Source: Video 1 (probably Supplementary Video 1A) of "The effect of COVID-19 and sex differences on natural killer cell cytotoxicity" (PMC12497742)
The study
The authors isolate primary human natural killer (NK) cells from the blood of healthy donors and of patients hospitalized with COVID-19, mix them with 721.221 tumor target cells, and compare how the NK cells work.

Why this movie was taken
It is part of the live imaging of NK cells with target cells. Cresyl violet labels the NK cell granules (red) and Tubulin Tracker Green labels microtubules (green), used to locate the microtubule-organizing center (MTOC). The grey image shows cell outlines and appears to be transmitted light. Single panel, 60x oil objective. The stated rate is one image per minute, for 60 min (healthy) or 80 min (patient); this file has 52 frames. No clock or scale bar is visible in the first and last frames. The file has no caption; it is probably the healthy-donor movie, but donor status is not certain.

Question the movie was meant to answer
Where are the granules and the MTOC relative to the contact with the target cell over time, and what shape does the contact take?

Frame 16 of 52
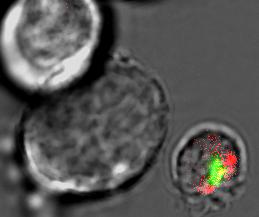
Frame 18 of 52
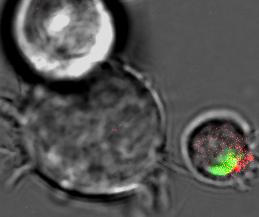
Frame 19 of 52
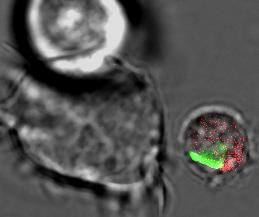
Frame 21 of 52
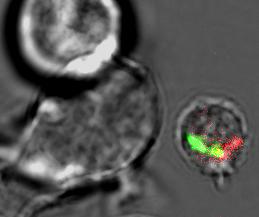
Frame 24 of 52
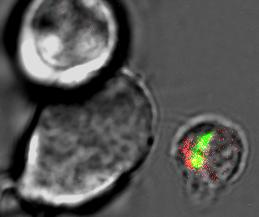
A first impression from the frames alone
Microtubules reach the target-facing side first and granules follow about two to three minutes later. The tubulin mass travels round the cell from the far half (16) along the lower flank (17-18) to the target side (19-22). Cresyl violet stays largely on the far side through frame 21, moves below at 22 and reaches the target side by 24. In the usual NK sequence granules converge on the MTOC first, and the MTOC then polarizes. Here an apparently decoupled tubulin mass leads and the granules catch up. Rigid rolling would carry both together, so at least part of this is differential movement. Slow dynein recapture after a failed first engagement is one possible cause.

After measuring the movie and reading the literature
Microtubule signal turns toward target before killing granules
In one natural killer cell not yet firmly attached to its target, the bright microtubule signal swings to the target-facing side about three minutes before the killing granules; the paper's own distance plots already contain this delay, and the movie cannot tell whether the microtubule center itself left the granules.

A natural killer cell normally gathers its killing granules at the microtubule-organizing center and turns that package toward the target. The first reader saw tubulin reach the target side first. In this one cell, over one turning episode, the pixels agree. Most green signal faces the target by frame 19, most red only by frame 22. The centroids, 2-10 pixels apart through frame 17, separate to 22-24 in frames 19-21 and return to 8 at frame 24, at each of three thresholds by the same course. The exact delay is soft: cross-correlation has no sharp peak.

What it means is not settled. No centrosome marker or volume exists, so the position of the organizing center is untested. The green structure in frames 19-23 is a rod or crescent, with its far end 31-42 pixels from the granules. Red signal is concentrated near its other end, 13-32% against 3-4%, and by eye a round overlapping spot lies there in frames 21-25. This favours a lengthening bundle whose base stays near the granules, followed by a joint turn of about 40 degrees from frame 21 to 22. Three results count against it. Against randomly placed granules, the closeness to one end is unusual in only 1 of 10 frames; the brighter green peak changes ends, lying on the far side in 3 of 10; and red moves away from the nearest green in frames 19-20. True decoupling and projection in a turning sphere each remain possible. Rolling could not be measured. A gap to the target is visible in frames 19-25, so this is not polarization at a synapse.

The display needs caution: bright green pixels are almost constant in number through frame 42, as if each frame were rescaled, while the paper's stills show a dimmer, cell-wide network.

The source paper plots the lag without discussing it in the passages read. In Figure 4B-C the MTOC distance peaks near 16 min and has fallen by 18; granules stay far until 19 and approach over 20-23 min. These curves match this cell, r = 0.91 and 0.96, so they appear to show one cell although the legend gives N = 3.

The patient movie shows no separation above 20 pixels in 76 measurable frames, but it starts in contact. Separable centrosome and granule movement is known in T cells. What remains is a real but single event, already present in the paper's plots, with an open mechanism. Volumes with a centrosome marker would decide it.

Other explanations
1. True decoupling: the MTOC moves first and granules are recollected (about 25%). For: 3-frame lag, 22-24 px separation, red-to-green distance rises in f19-20, weak end-attachment null. Against: far more red lies at one end of the green than at the other; overlapping spot at the granule side.
2. Projection or focal-plane effect in a turning sphere (about 25%). For: one plane, 1 min steps, surface tuft changes place, red dim at f18-19. Against: separation persists over f19-21. Not testable: grey-texture ring correlations were only 0.14-0.47, although the code recovered an imposed 40 degree turn.
3. Display artefact (about 5%). For: only the brightest tubulin is shown. Against: holds at three thresholds and the authors' plots diverge likewise.
4. Dynein recapture after failed engagement: a mechanism for rival 1, wholly untested here.

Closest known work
Nearest: the source paper PMC12497742 (opened), whose Figure 4B-C plots the lag of this cell. What is left is pointing it out and the elongated shape of the tubulin.
PMC4448150 (passages opened): 4D CTL imaging; granules collapse to the centrosome by about 2.5 min, centrosome docks at 5.8 min. Same: granule and centrosome timed separately. Differs: CTL, 3D, real centrosome marker, stable synapse, granules gather before docking.
PMC2791175 (passages opened): weak-signal CTL conjugates polarize the centrosome without recruiting granules. Differs: fixed T cells at a formed synapse.
PMC8302442 (passages opened): 4D CTL imaging; weak signals give repeated centrosome polarization and retraction and less uniform granule-centrosome distance. Differs: CTL with centrosome marker.
PMC5826174 (passages opened): review; granule and MTOC movement can be uncoupled, including granules first.
PMC11844255 (passages opened): NK granule convergence can be uncoupled from polarization.
PMC4999542 (passages opened): standard NK sequence.
PMC2893988 and PMC5166499 (NK convergence papers) were not available.
PMC3708132 (search opening only): stable microtubule array with centrosome polarization in T cells.

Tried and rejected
Near-end attachment against a random-angle null: unusual in 1 of 10 frames only; my earlier claim that granules never leave that end is withdrawn. Brightest green spot as MTOC: at the granule side in 7 of 10 frames, far side in 3, so not a reliable marker. Cross-lag: no sharp peak. Grey-texture rotation: uninformative. Surface tuft as rotation mark: too changeable, by eye. Automatic circle fit: radius unstable (30-36 px), so centres for f14-25 were set by hand and angles elsewhere are less reliable. Pure display artefact: not favoured. Video2: no sustained separation. Eight literature searches gave no report of microtubules leading granules in an unattached NK cell.

